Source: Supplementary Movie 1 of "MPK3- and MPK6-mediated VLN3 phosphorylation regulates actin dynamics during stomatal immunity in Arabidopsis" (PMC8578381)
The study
The authors ask whether VLN3, a villin already known to bundle actin filaments and to sever them when calcium is present, takes part in stomatal defence against bacteria, and whether MPK3/6 act on it. Part of the work uses purified proteins.

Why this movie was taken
It is the condition without VLN3 in a cell-free series that tests VLN3 and its variants. Prepolymerised actin filaments labelled with Oregon green (shown in greyscale) were adhered to the cover glass of a perfusion chamber and filmed by TIRF microscopy. Here the actin is with MPK3 activated by the kinase MKK5DD; the series was run with 10 µM free calcium. There are no cells. Single panel; printed clock 00:00:00 to 00:00:39, read as seconds (1 s per frame, as the paper states). Scale bar 2 µm. The frames do not label the condition; it comes from the file order and caption.

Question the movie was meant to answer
What happens to individual actin filaments over time with activated MPK3 but no VLN3, and do they break?

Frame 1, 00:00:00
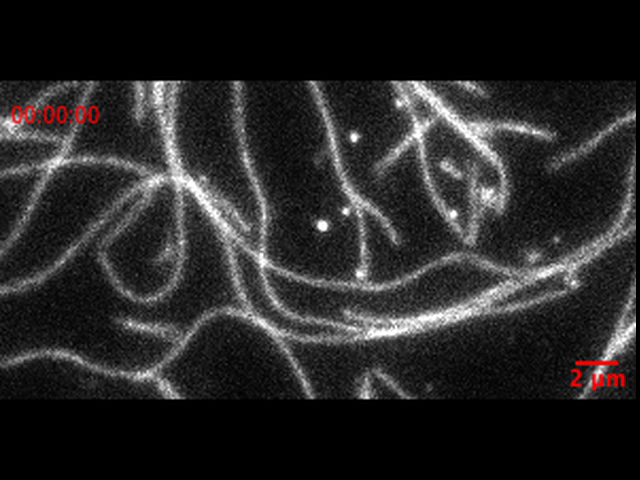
The system is purified actin outside any cell: filaments polymerised beforehand from Oregon green-labelled subunits, stuck to glass and lit only near the surface by TIRF. Each filament is a two-stranded helix of non-covalently bound subunits, semi-flexible, with a persistence length of about 10 µm in other work. Villins such as VLN3 bundle filaments and, with calcium, can wedge between subunits and sever them. Here MKK5DD has switched on MPK3, but its candidate substrate VLN3 is absent, so the test is whether active kinase, 10 µM calcium, attachment or illumination breaks filaments without it.

At the start the filaments are mostly long and continuous, several running 10 µm or more without a gap. They bend smoothly, and one turns back in a hairpin under 2 µm in radius, a curvature probably held by surface attachments. Strands are brighter where they cross or run side by side; with no bundler added, this is probably overlap from adsorption rather than cross-linking. A few pieces of roughly 1–3 µm, free ends and bright puncta, perhaps actin aggregates, are already present, so they cannot be counted as breaks during filming. Severing would appear as a new gap within a continuous filament, leaving two facing ends.

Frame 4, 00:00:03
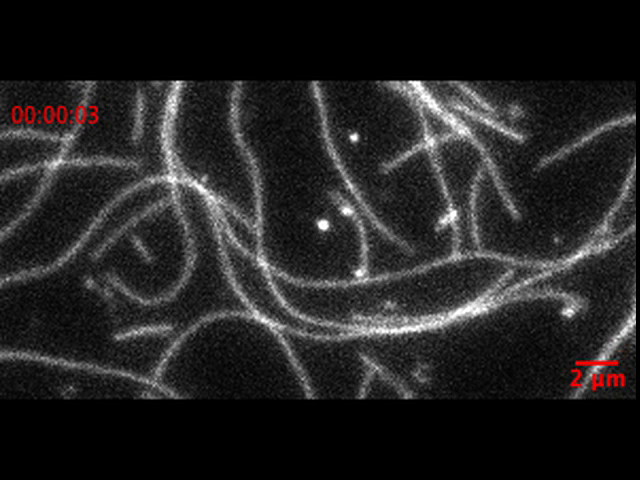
Thermal motion is bending and swinging the filaments between sparse attachment points, and most stay continuous. The undulating filament at lower left flattens and a hooked free end at upper right straightens, while the brightest puncta stay fixed, so the filaments themselves are moving. Solvent collisions can do this; the motion alone implies no kinase action on actin.

An apparent fork near the centre resolves into a long filament and a separate short one carrying puncta, and two converging tips to their right part by about 1 µm. This supports overlap rather than stable cross-linking.

Two possible breaks need caution. The hairpin's left side opens within 1 s, nearly closes, then shows a gap again; a nearby arched filament likewise ends short of the junction it seemed to join. Strain at the tight bend may have snapped the hairpin, but two filaments touching, or a segment leaving the TIRF layer, could look the same. The hairpin was therefore less securely held, or less certainly one filament, than I suggested.

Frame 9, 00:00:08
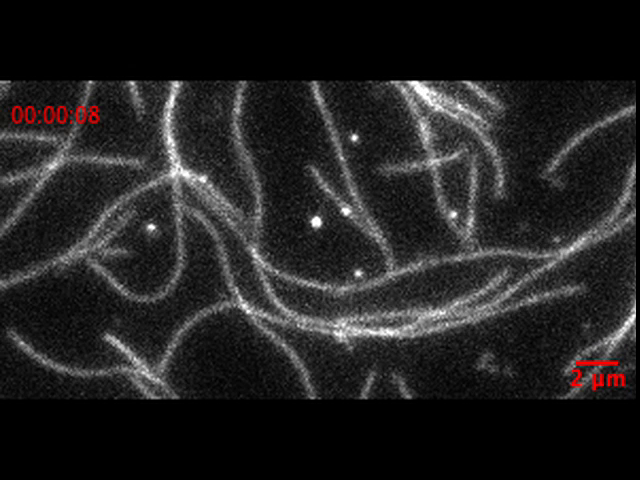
The filaments keep bending and pivoting on loose attachments, and none of the long ones shows a clear break. The short central filament swings about its upper punctum and settles along its long neighbour, leaving the lower punctum behind, so that punctum was not part of it. The crossbar at upper right and the short arched filament by the right-hand punctum come away from the strands they seemed joined to, showing separate filaments of about 4 µm, and the loose piece at lower left, just under 3 µm, drifts onto another filament. With no villin present, these changing contacts favour chance overlap over cross-linking. Clumps that appear and vanish between seconds are probably diffusing aggregates.

Two candidate breaks look more like touching filaments. At 4–5 s the strand beyond the hairpin's gap shows a free end inside the loop and lies along the long strand to its left. It is therefore separate, at least 4 µm long, though a break at the sharp kink in the first second cannot be excluded. The hairpin itself remains an open hook without shortening further. The inverted V at the bottom edge opens at its apex at 7 s, leaving two ends about 1 µm apart at 8 s. So sharp a kink was more likely two touching tips than one filament.

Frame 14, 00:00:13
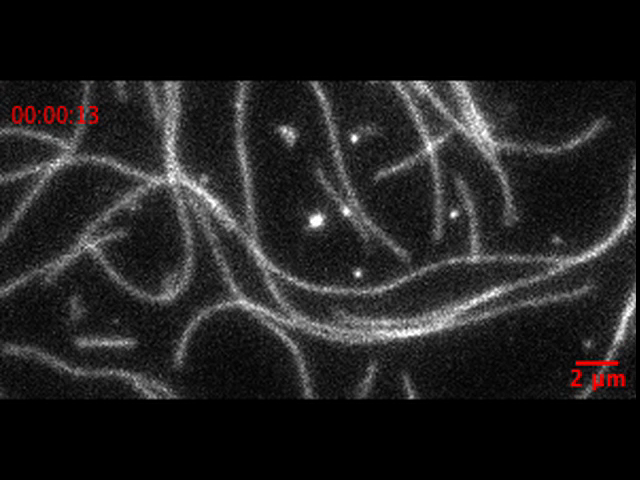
The filaments keep rearranging by thermal motion, and contacts form and part without any clear break. Individual lengths hold: the short central filament pivots on its punctum and measures about 4.5 µm wherever both its ends resolve, as it did at 3–5 s, and the loose lower-left piece, now lifted off its neighbour and turned flat, remains just under 3 µm. Ongoing severing or rapid depolymerisation should have shortened them.

At upper right, two filaments that met in a V separate at 9 s and swing independently. One leaves its bright punctum behind by 12 s, so that spot is probably surface-bound. A separate filament projecting sideways from the right sweeps its free tip across to touch the neighbouring strands at 10 s, mimicking a branch.

The hairpin's open end again meets the strand beside it, and by 13 s that strand's own tip reaches more than 1 µm past the contact into the loop. This is the overlap expected of two filaments, not of one snapped at the bend. In the lower group, a free-ended strand settles along its neighbours and brightens the overlap; without villin, this is probably loose alignment. Active MPK3 still shows no visible severing of its own.

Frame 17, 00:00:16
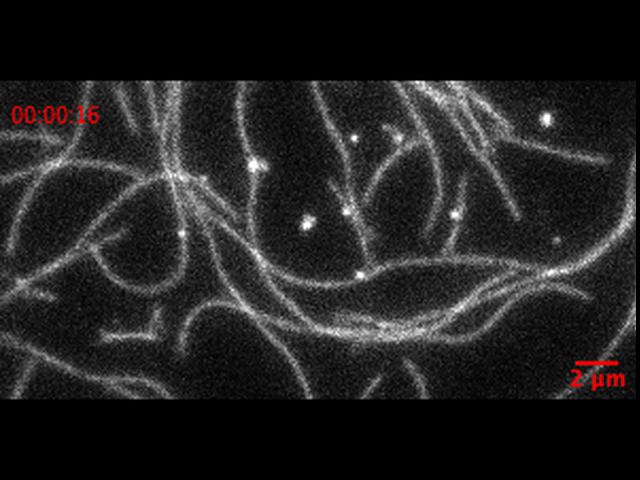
The filaments keep fluctuating thermally, and contacts reverse within a second or two, still without a clear break. The best test is at upper right, where the sideways-projecting filament comes away from the neighbouring strands at 15 s, leaving a gap that could pass for a cut, then meets them again at 16 s. Severed ends should not rejoin so readily, so this was probably a separate filament of 5–6 µm touching the others, rather than the free end of one of them.

The closely aligned lower strands spread apart, and one bows away toward its free end, confirming that their alignment was loose, as expected without villin to cross-link them. The short filament beside the right-hand punctum swings across that fixed spot and keeps its length of about 4 µm.

A piece of 1–1.5 µm joins the end of the loose lower-left filament at 16 s, making an L. It is probably the short piece that lay against the bottom of the hairpin at 13–14 s and appears blurred just below it at 15 s. A similar piece has been moving inside that loop since the start, so nothing here links it to a new break.

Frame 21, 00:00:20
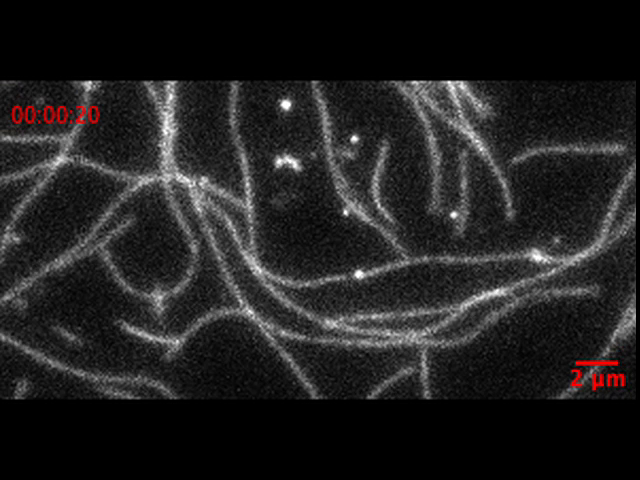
The filaments keep making and breaking contacts by thermal motion, and none shows a clear cut. The sideways-projecting filament at upper right meets and leaves its neighbours again, then lies free at about 5.5 µm with both ends visible. The crossbar likewise bends into an arc and swings clear of the hanging filament, still about 4 µm. These gaps are therefore separations of whole filaments, not breaks.

Apparent joining is just as loose. The short piece of the L swings up to bridge to the hairpin at 17 s and lies across the hairpin's bottom by 18 s. The remaining piece, still just under 3 µm, touches the free end of the lower arch at 18 s, lies alone at 19 s and touches again at 20 s. This resembles end-to-end annealing, but only lasting continuity would show it.

At the bottom edge, the two strands of the former V touch again, with one extending past the contact, supporting separate filaments. The lower strands now resolve individually, as expected without villin. The largest bright punctum, beside the central filament, comes loose at 18 s after creeping about 1 µm, so it was only weakly held. Active MPK3 alone still causes no visible severing.

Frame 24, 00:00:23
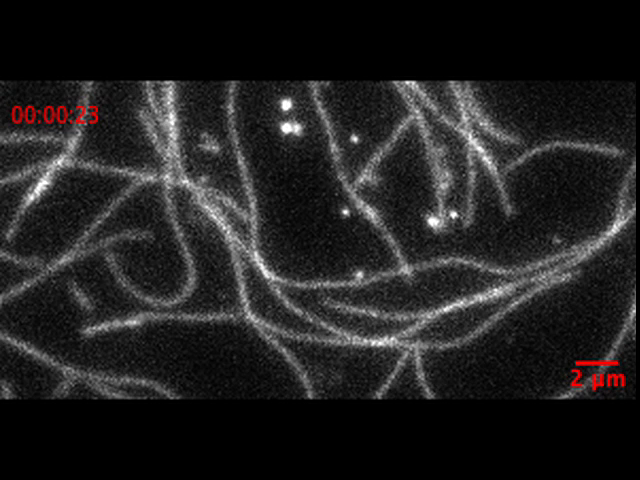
The filaments continue to exchange end and side contacts by thermal motion, and none visibly breaks. The loose lower-left piece that had touched the arch parts from it at 21 s, so that contact was not annealing. By 22–23 s the arch straightens and the two form one line of about 8 µm. Its brighter outer 3 µm roughly matches the piece, so it probably lies against or over the arch's end; two more frames cannot establish annealing.

The crossbar swings until it bridges two longer filaments, and the central filament's lower tip lifts off the filament below, then returns and crosses it. These are whole filaments pivoting, since their lengths hold.

The hairpin stays an unbroken U with one free end after losing the short piece by 22 s. Bending to under 2 µm radius therefore has not snapped it here. At far left, part of a strand brightens abruptly at 23 s, probably because other actin from solution has settled along it. Nearer the junction, the thick strand at upper left splays into separate filaments, fitting loose alignment without villin.

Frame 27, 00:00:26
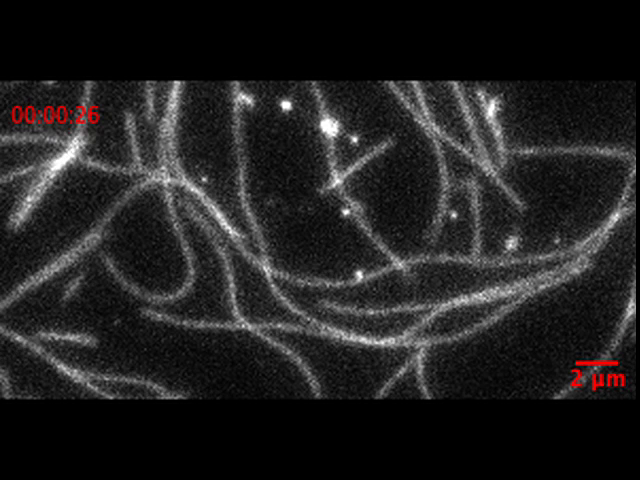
The filaments still only exchange partners by thermal motion. The aligned lower-left pair comes apart at 24 s: the arch keeps its free end, and the loose piece pivots onto the hairpin, then lies alone at 25 s, still just under 3 µm. That 8 µm line was therefore two touching filaments, not an annealed one.

The main change is at far left, where a rod nearly 5 µm long and at least twice as bright as a single filament lies along a strand from 24 s. It is probably a few filaments side by side, arriving together; without villin, a crowding agent or chance contact could hold them.

The crossbar leaves its right-hand neighbour by 24 s and lies across the central filament, still about 4 µm. The short filament by the right-hand punctum comes off its neighbour by 26 s with both ends free and about 4 µm remaining, so it moved whole. The longer hanging filament's lower tip, no longer beside a bright clump, swings inward and fades, probably rising out of the TIRF layer rather than shortening.

One candidate break is at upper left, where a strand of about 2.5 µm stands apart from another end above it. The strands there had already splayed, so separation is likelier than severing by active MPK3.

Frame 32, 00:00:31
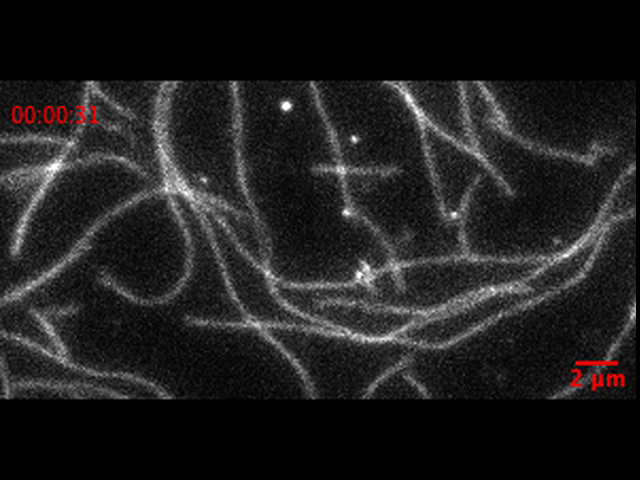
The filaments keep pivoting and trading contacts thermally, but the interval includes the closest thing yet to a break. The central filament looks continuous at 26 s, opens beside its punctum at 27 s into two facing ends up to about 1 µm apart, then reads as one line again at 30–31 s. A real break cannot be excluded. However, the lower stretch swings about its crossing as a separate rod of 4.2–4.5 µm, the length of the short filament that lay along its neighbour here earlier, so two filaments meeting end to end is likelier.

The bright rod at far left splits from 27 s and fans into thinner strands, so it was a loose stack of filaments rather than a cross-linked bundle. Elsewhere lengths hold. The crossbar, still about 4 µm, rotates across the central filament, and the loose lower-left piece stays just under 3 µm while again forming an L with a shorter fragment. At upper right, the faded tip reappears beyond its punctum at 29–30 s, supporting movement out of the TIRF layer rather than shortening. The hairpin remains unbroken. Active MPK3 without villin still produces no accumulating fragments.

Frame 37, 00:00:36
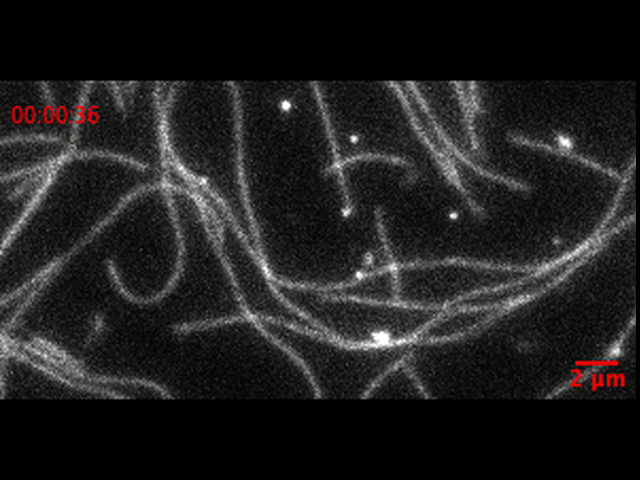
The central pair gives the clearest evidence yet that the gap at 27 s lay between two separate filaments. At 32 s the upper filament's tip reaches past its punctum while the top of the lower rod lies beside it, so their ends overlap, which the halves of a freshly cut filament should not do so easily. They then part, look continuous again at 34 s and part once more, while the rod stays at 4.3–4.4 µm, pivoting about its crossing.

At upper right, the sideways filament swings one end onto the right-hand strand at 32 s and is clear of its former neighbours by 33 s, still 5–6 µm long. The short filament by the right-hand punctum touches the hanging filament at 34 s, then can no longer be picked out; it may lie along that filament or have left the TIRF layer, and no new pieces appear. The lower-left L comes apart. Bright aggregates land on filaments, and from 34 s one shifts back and forth along the lowest strands without cutting them. Active MPK3 alone still shows no clear severing.

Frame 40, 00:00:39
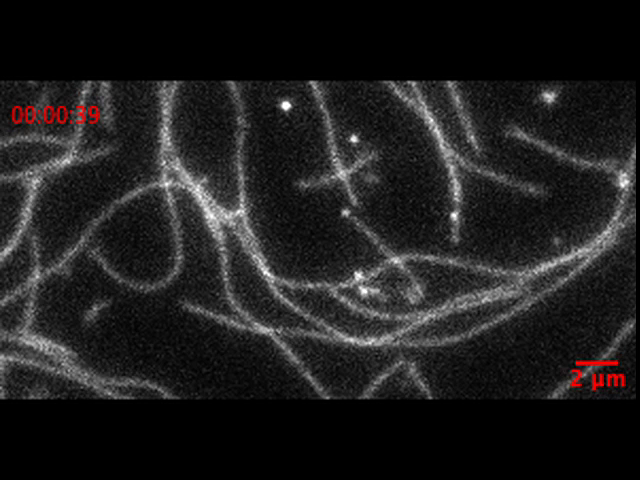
The filaments end the movie as they spent it, swinging and trading contacts thermally, with no clear break. At the centre, the upper filament leaves its punctum at 37 s while the spot stays put, so the punctum is surface-bound. By 39 s the lower rod pivots up to reach that spot and measures about 5 µm from the spot to its far end. The spot itself probably adds to the 4.3–4.4 µm seen just before; in any case the rod has not been cut down.

The bright aggregate leaves the lowest strands by 38 s, and they are still continuous where it lay. At far left, a filament of about 5 µm that had lain along the long strand running out from the upper junction swings off and crosses it, with both ends visible by 38 s. This is a separation rather than a new fragment. The crossbar stays near 4 µm, and the hairpin is still unbroken as its free end meets the adjacent strand.

Across 39 s, then, active MPK3 without VLN3 causes no evident severing here, nor do calcium or illumination. VLN3's own effect needs the companion movies.

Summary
Actin filaments are polar, two-stranded polymers held together by non-covalent contacts, stiff over micrometres yet bent by thermal forces. Here purified filaments, loosely held near the glass, meet active MPK3 without VLN3, with calcium reported in the series. At 0 s most are long and continuous. Through 39 s they bend, pivot and trade contacts, as thermal motion alone would produce.

Apparent junctions come apart: the sideways filament at upper right parts from and meets its neighbours at 15–16 s, then lies free at 20 s. The lower strands align, then resolve individually by 20 s, and a bright multi-filament rod that settles at far left at 23–24 s splays from 27 s, so alignment is loose, as expected without a bundler. The central filament seems to open at 27 s, but overlapping ends at 32 s show that two filaments probably met there. Filaments that can be followed keep their approximate lengths: the crossbar stays near 4 µm, the short central filament near 4.5 µm and the lower-left piece just under 3 µm while visible. The hairpin survives to 39 s. Short fragments do not steadily accumulate.

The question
Individual filaments move and rearrange, but none clearly breaks. For this field and 39 s, the movie answers the question fairly clearly; for MPK3 in general, only partly. The best evidence is the preserved lengths and hairpin at 13, 20, 31 and 39 s, and the reversible contacts at 15–16 and 30–34 s. Traced filament length in the field falls only from about 234 to 210 µm as the label dims, and separate objects under 3 µm fluctuate between 7 and 18 without a steady rise. The same tracing finds loss where it occurs: in the companion movie with VLN3 phosphorylated by active MPK3, filaments visibly fragment and traced length falls from about 130 µm to almost none, while fixed spots stay in focus; with VLN3 alone it falls from about 146 to 93 µm. Gaps at 8, 26 and 27 s here are better explained by filaments separating, though a rare break cannot be excluded, because filaments cross, leave the field and leave the TIRF layer. The movie cannot show that MPK3 was active; kinase checks and severing counts from replicate fields are needed, and one field per condition does not give rates.

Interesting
1. The crossbar rotates while staying across the central filament at 26, 31 and 39 s, and the bright rod at far left stays together for a few seconds. Weak attraction, perhaps from a crowding agent (methylcellulose can bundle actin on its own; PMC2443286), or simple confinement near the glass could hold them. I am fairly sure of the contacts, not of their cause. Varying crowder and salt while measuring contact times would test this.

2. Touching ends part repeatedly (lower left, 18–24 s; centre, 27–36 s) without lasting annealing. The ends may be misaligned, of incompatible polarity or blocked, or the contacts too brief. I am moderately sure that these pairs did not anneal, but not why. Two-colour filaments with marked polarity, with and without capping protein, would tell.

3. Filaments pivot at and leave small fixed puncta; the central one is clear of its spot at 22–24 s and again at 37 s. The largest punctum is different: it creeps about 1 µm by 17 s and comes loose at 18 s. The puncta may be actin aggregates held to the glass with different strengths, or tethering sites. I am confident that the small ones are fixed, but not that they tether. Varying tether density and imaging a labelled tether would test this.

